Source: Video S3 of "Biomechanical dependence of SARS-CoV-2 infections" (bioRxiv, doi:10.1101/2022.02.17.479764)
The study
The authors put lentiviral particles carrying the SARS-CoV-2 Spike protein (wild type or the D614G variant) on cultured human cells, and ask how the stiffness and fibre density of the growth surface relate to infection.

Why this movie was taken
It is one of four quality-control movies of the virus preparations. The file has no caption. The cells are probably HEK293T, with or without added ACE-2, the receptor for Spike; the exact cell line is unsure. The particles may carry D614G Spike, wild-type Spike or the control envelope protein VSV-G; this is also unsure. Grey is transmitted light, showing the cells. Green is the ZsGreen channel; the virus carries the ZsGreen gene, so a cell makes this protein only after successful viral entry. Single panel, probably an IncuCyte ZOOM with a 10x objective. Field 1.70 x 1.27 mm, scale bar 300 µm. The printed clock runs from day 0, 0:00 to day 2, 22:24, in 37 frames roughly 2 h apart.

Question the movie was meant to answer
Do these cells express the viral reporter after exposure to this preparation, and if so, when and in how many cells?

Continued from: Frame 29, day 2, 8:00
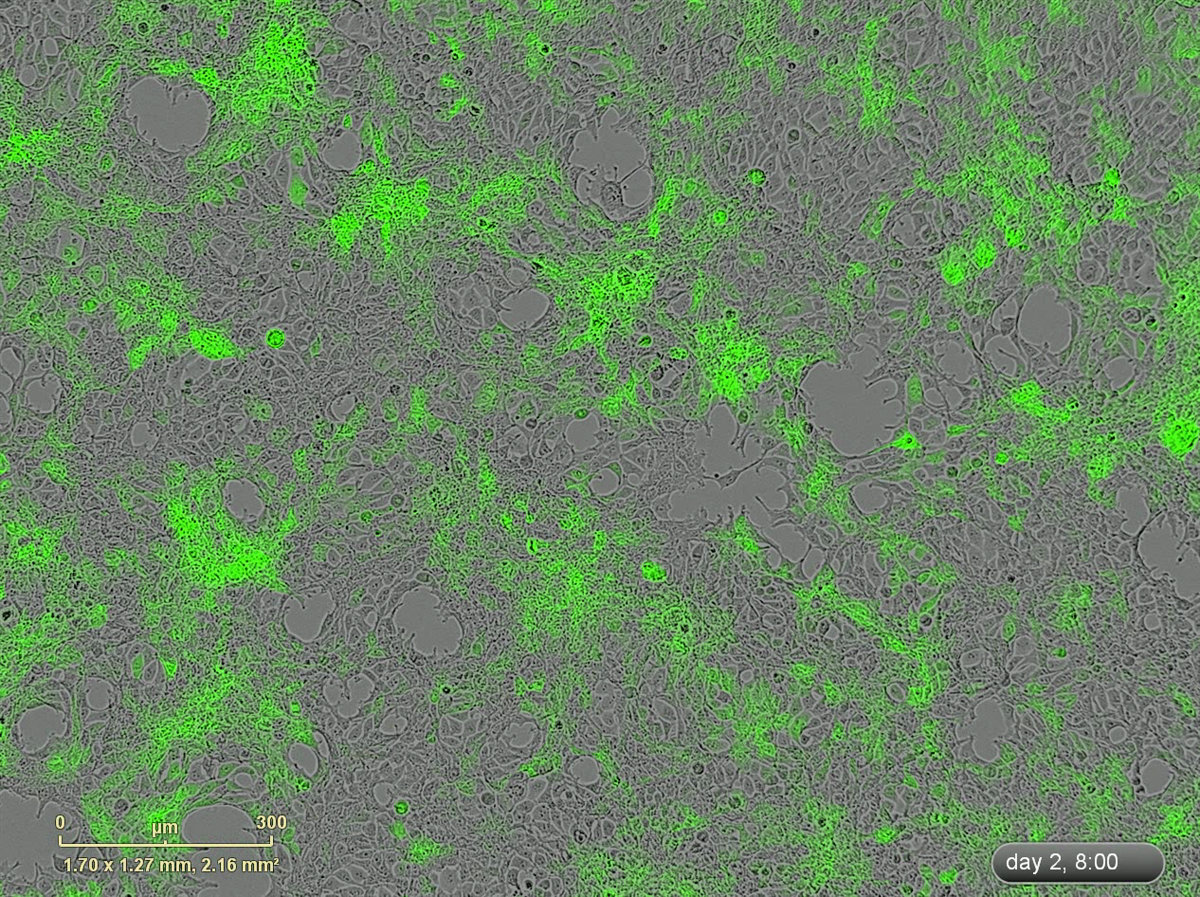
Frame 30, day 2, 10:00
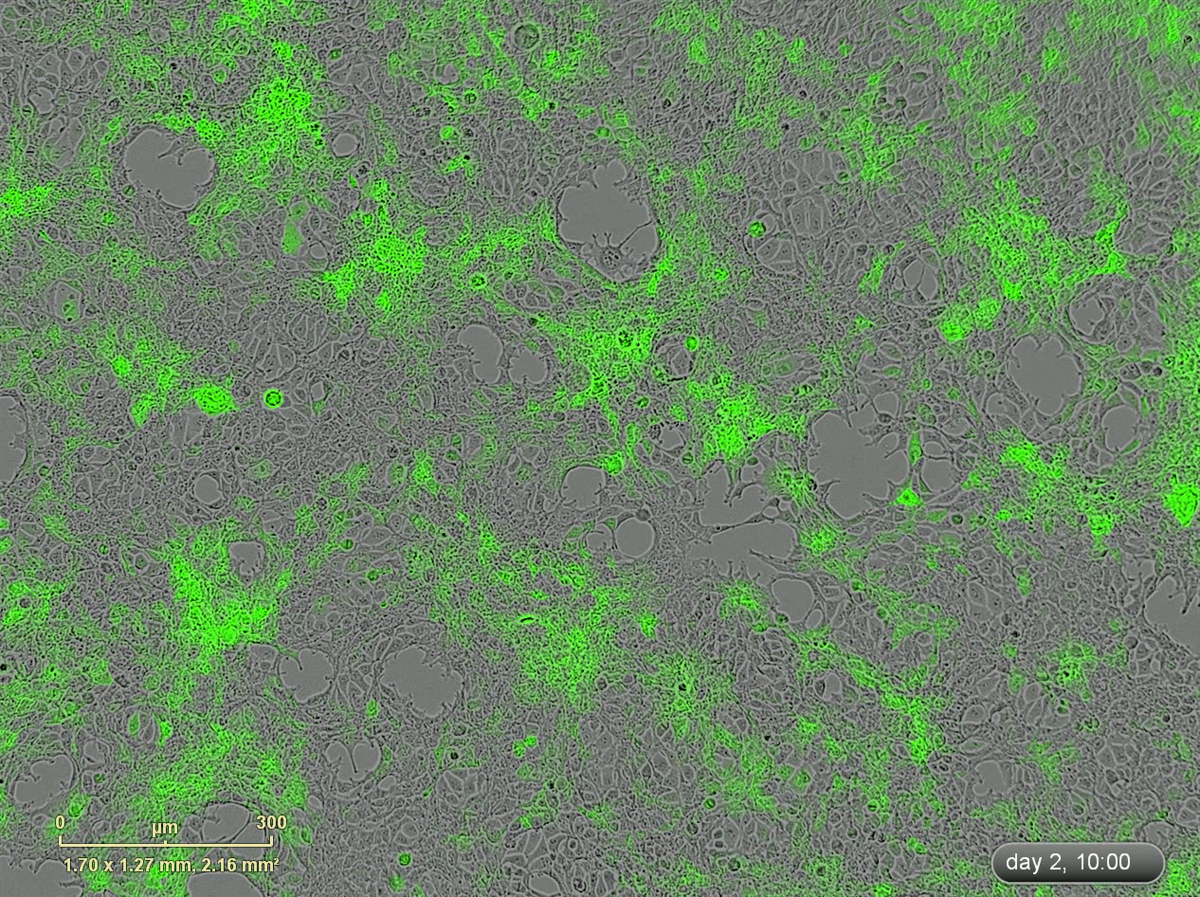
Stretched cells seem to be the weak points where this crowded sheet opens. Left of the central gap, broad, thin cells bordered a single hole at 8:00; a second hole now lies where they were, with a narrow cell strip between the two. They probably retracted, or their neighbours pulled them off the surface. Another small hole nearby has enlarged, and the opening along the top margin has widened, leaving a spiky, unlabelled cell at its rim. Repair continues alongside: cells fill a hole beside the upper-left clusters, and a strand seals off the lower right arm of the central gap.

One ZsGreen-positive cell below the top-margin opening now shows an especially dark core, but it has already had a round outline since about 4:00. Six hours is too long for an ordinary mitosis, so it joins the persistently rounded cells. The left-gap sphere has been round for about 14 h, with ZsGreen and dark clumps retained, still favouring arrest or slow death. Bright clusters persist among dark areas, with no clear overall rise; the view has shifted again.

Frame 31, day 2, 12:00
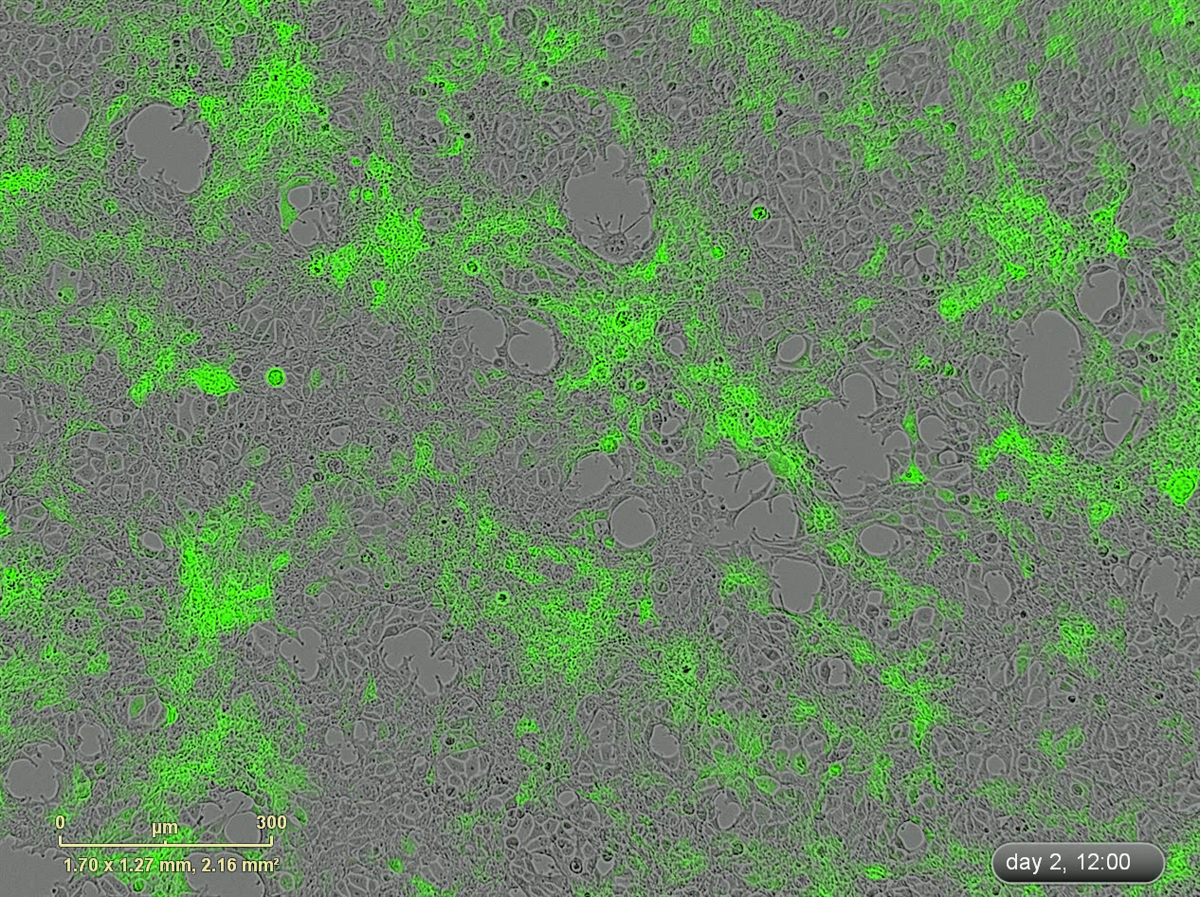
The sheet is still being remodelled locally, with no net closure or general failure. Beside the upper-left clusters, a broad, flat ZsGreen-positive cell has narrowed to a crescent on the rim of a newly opened, two-lobed hole. This supports my idea that thin, stretched cells are weak points. Another smooth-rimmed hole opens farther up, and the new one left of the central gap enlarges, but its separating cell strip holds.

Elsewhere cells win: they fill the small hole above the lower-left patch, nearly fill another nearby, and advance into the lower central gap. At the top-margin opening, the spiky unlabelled cell reaches onto bare surface with longer processes, probably exploring rather than only retracting.

In the lower central sheet, the ZsGreen-positive cell with a metaphase-like dark bar at 10:00 is no longer at its place. A rounded, dark-cored positive cell now lies about 35 µm away, so the cell may have divided or may simply have moved and turned while still rounded. The left-gap sphere, now round for about 16 h, still retains ZsGreen. Overall expression shows no clear rise.

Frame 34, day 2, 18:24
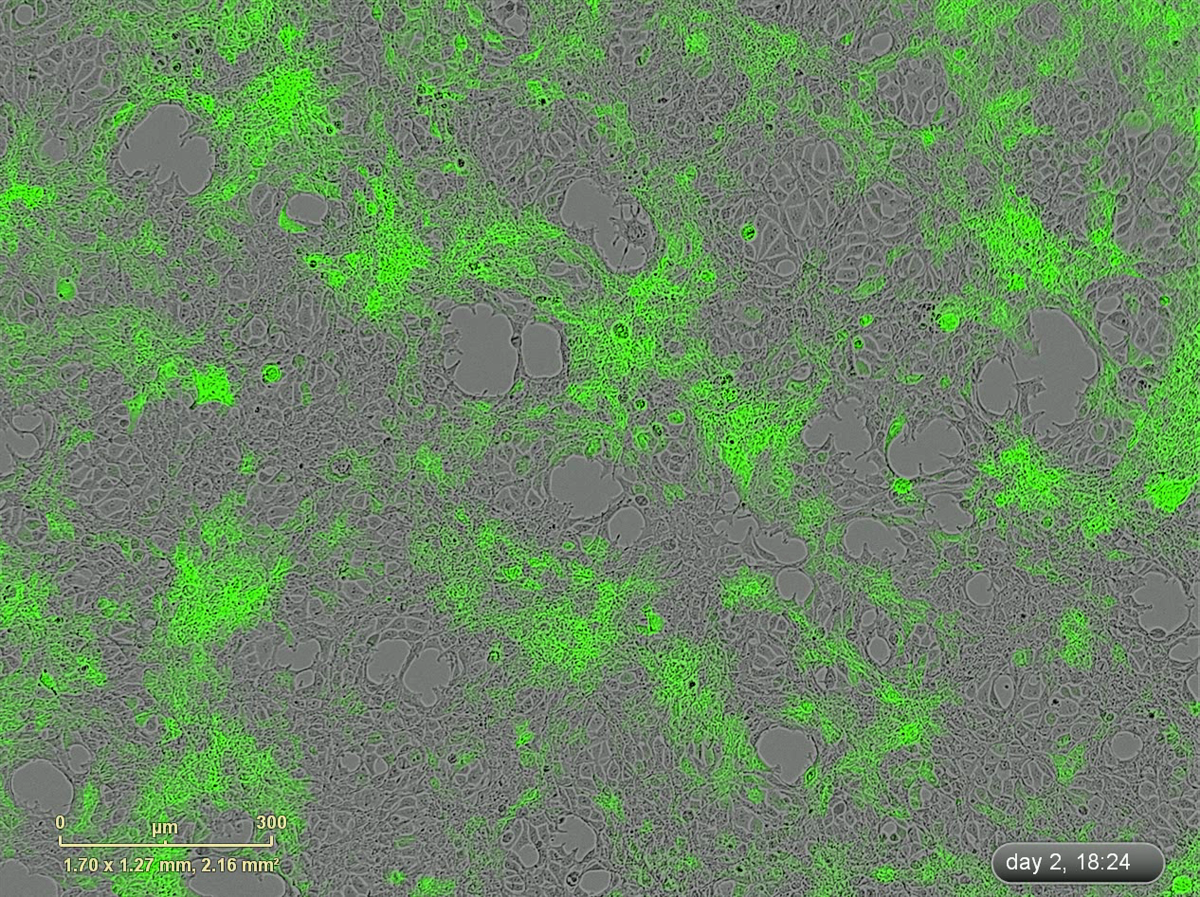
The cells keep redistributing the openings rather than closing the sheet, which fits a crowded culture in which spreading and contractile tension are locally balanced. Left of the central gap, one of the paired holes enlarges greatly by 14:24, while the narrow cell strip between them still holds. To the gap's right, cells narrow one opening as a small one beside it widens. Two ZsGreen-positive cells bridge the two; the lower one stretches along the rim, then contracts to a compact body. Another hole opens in the lower sheet by 16:24, yet cells fill others near the right margin. The unlabelled spiky cell shifts along the rim of the top-margin opening while sending out new processes, supporting exploration.

Positive cells still divide: beside the left-gap sphere, one is round with a metaphase-like bar at 16:24 and has become two touching bodies by 18:24. The sphere itself, after about 22 h, is about 28 µm across, against 31 at day 1, 22:00; it loses its smooth outline at 16:24 but retains ZsGreen, favouring arrest or slow death over lysis. The dark-cored positive cell is still round after about 14 h, against ordinary mitosis. Positive patches slowly strengthen, with strongly positive area rising from about 15 to 17%, while many cells remain dark.

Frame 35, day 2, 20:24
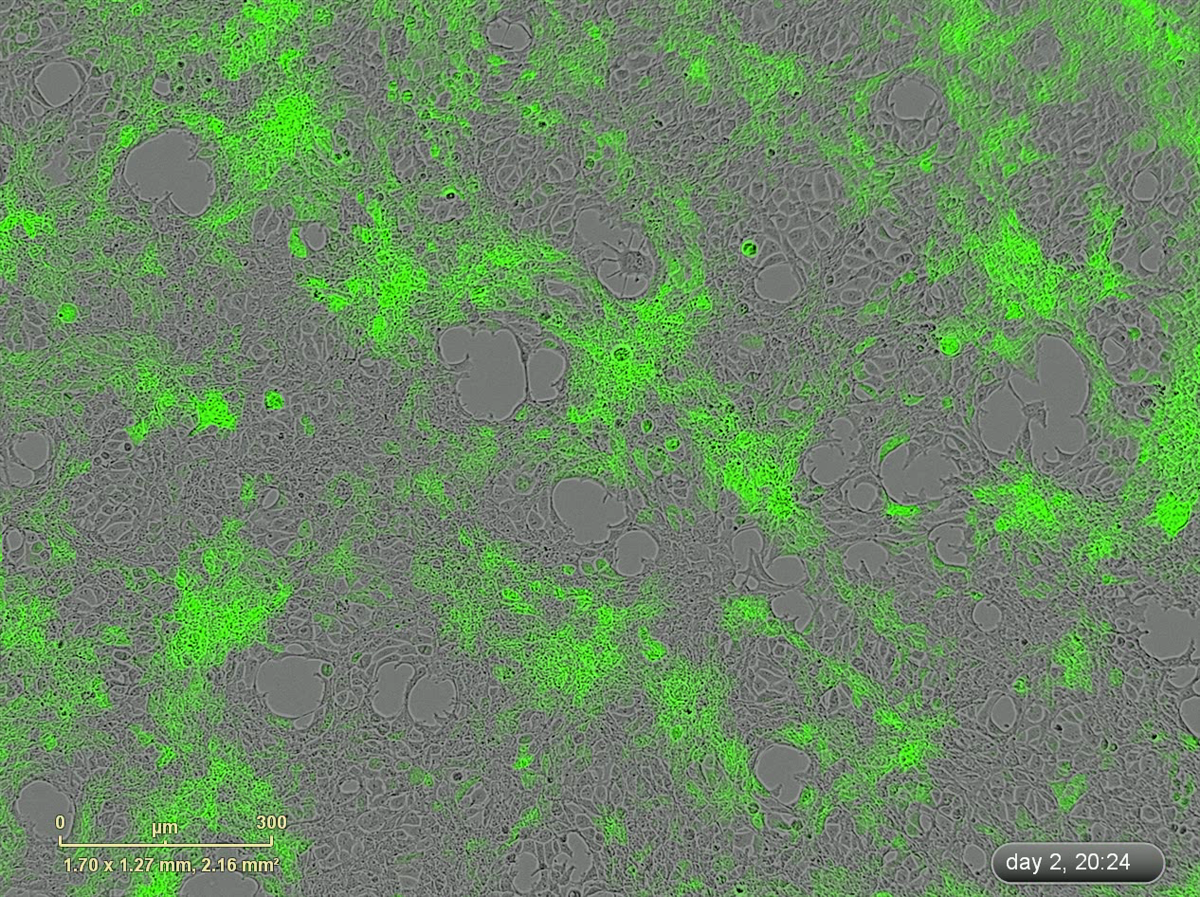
Broad, thinly spread cells continue to be where the sheet gives way. Smooth-rimmed holes open or widen inside patches of large, flat, mostly unlabelled cells: near the upper right, beside the lower-left patch, near the right margin, and right of the top-margin opening, where one grows from a small pore to about 60 µm. The densely packed ZsGreen-positive clusters stay intact: only about a tenth of the cell area bordering the holes is positive, against over two fifths of the sheet away from them. Tension probably concentrates where cells are thinnest, and thin cells also look dimmer; this does not show that ZsGreen expression protects cells.

Elsewhere cells recover ground: they nearly fill the hole with the positive crescent cell, advance into the top-margin opening around the spiky cell, and shrink the smaller of the paired holes, whose dividing strip still holds. Right of the central gap, the lower ZsGreen-positive cell re-stretches along the rim, so its contraction was reversible.

The left-gap sphere, after about 24 h, looks less regular but still keeps ZsGreen, so early re-spreading or breakdown is possible. The dark-cored cell remains round at about 16 h, far beyond an ordinary mitosis. Expression shows no clear rise over this short interval.

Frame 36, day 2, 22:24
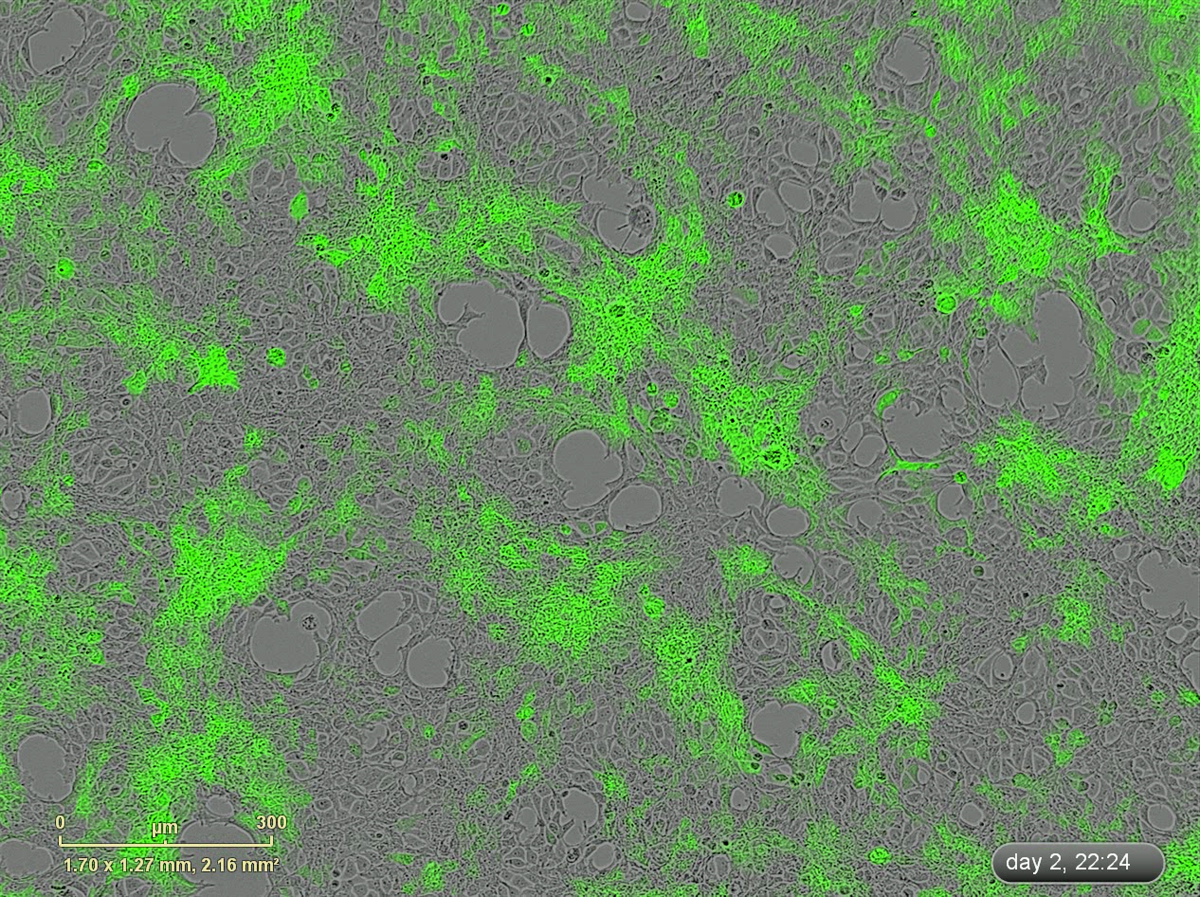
The flat, mostly unlabelled cells give way again: right of the top-margin opening, a two-lobed hole and several smaller ones open among them, while the hole I measured at 60 µm shrinks. This again places the weak points in thin cells. The smaller of the paired holes rounds out and widens, although its dividing strip holds. Cells close the hole beside the upper-left crescent cell.

The spiky unlabelled cell rounds up its body and loses several processes but keeps a few thin ones on bare surface; mitosis or loosening adhesion is possible. The dark-cored cell loses its clear round outline, favouring re-spreading or late division over death. The left-gap sphere stays compact after about 26 h and still keeps ZsGreen. Its outline is slightly irregular, as at 20:24, but it has not re-spread.

ZsGreen brightens by about an eighth within 2 h, while cell-free surface does not, and the strongly positive area grows from about 18 to 22%. A parallel culture from the same study also brightens at this hour, so part of the step may come from imaging. The preparation therefore yields reporter-positive cells from roughly 6 to 8 h and widespread, still strengthening but incomplete expression, probably through transduction. The movie cannot tell which envelope mediated entry.

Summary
The vector must enter a cell, be reverse transcribed and be expressed before that cell makes ZsGreen. At day 0, 0:00, sparse islands of attached cells show only background. The first cells turn positive at about 6 to 8 h, and more follow through day 1, 4:00, with bright cells beside dark ones. This rise argues against carried-over protein and favours transduction.

Meanwhile cells spread, divide and join their islands, nearing confluence by day 1, 14:00. Both positive and unlabelled cells divide, so expression does not obviously stop growth. Later, the crowded sheet seals some gaps while smooth-rimmed holes open elsewhere, probably under contractile tension; from day 2, 2:00, open surface stays at about 3 to 4% of the field. ZsGreen pauses from day 1, 4:00 to 12:00 and dips at day 2, 2:00. A parallel culture of the same study also dips around these times, so imaging may be partly responsible. Otherwise it keeps rising: the strongly positive area nearly doubles, from about 12% at day 2, 4:00 to 22% at 22:24. Slow accumulation and growth of positive families probably continue among many persistently dark cells.

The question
Yes, these cells express the reporter. The movie answers this and the timing clearly, but the number of cells only partly. The day 0, 0:00 frame shows no positive cell, ZsGreen is faint at 6 h and clear at 8 to 10 h, and expression is widespread by 20 to 24 h. At the end roughly 40% of the central field is positive by area, depending on the threshold, but cells cannot be counted reliably in the dense sheet. In the study's culture described as lacking ACE-2, cells grow similarly and none clearly turns positive, so growth and imaging alone do not create the signal. Whether it received the same preparation is unknown, so plasmid carry-over remains possible and the envelope cannot be identified.

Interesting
Some large ZsGreen-positive cells stay round far longer than an ordinary mitosis: the left-gap cell stays compact for about 26 h, while others lose their round shape after 10 h or more. A positive sphere at day 1, 4:00 probably divided into three. Arrested, polyploid or Spike-fused cells could explain both. The rounding is clear, the three-way division likely, the cause a guess. Nuclear and membrane dyes, with VSV-G and receptor-negative controls, would test it.

Late holes repeatedly open among thin, mostly unlabelled cells: hole rims are about a tenth positive, against some two fifths of the sheet away from them. The culture without ACE-2 keeps a similar open area without any clear expression, so neither transduction nor ZsGreen is needed. Local tension or weak adhesion could explain it; I am fairly sure of the association, less of the cause. Myosin inhibition, traction measurements and matched local density would test this.

Scattered positive cells give way to coherent bright patches by day 2. Clonal inheritance is plausible, but neighbouring infections, crowding or dilution of unintegrated vector could contribute. I am fairly sure of the pattern, not the mechanism. Nuclear lineage tracking, a mix of two reporter colours and an integrase inhibitor would discriminate.

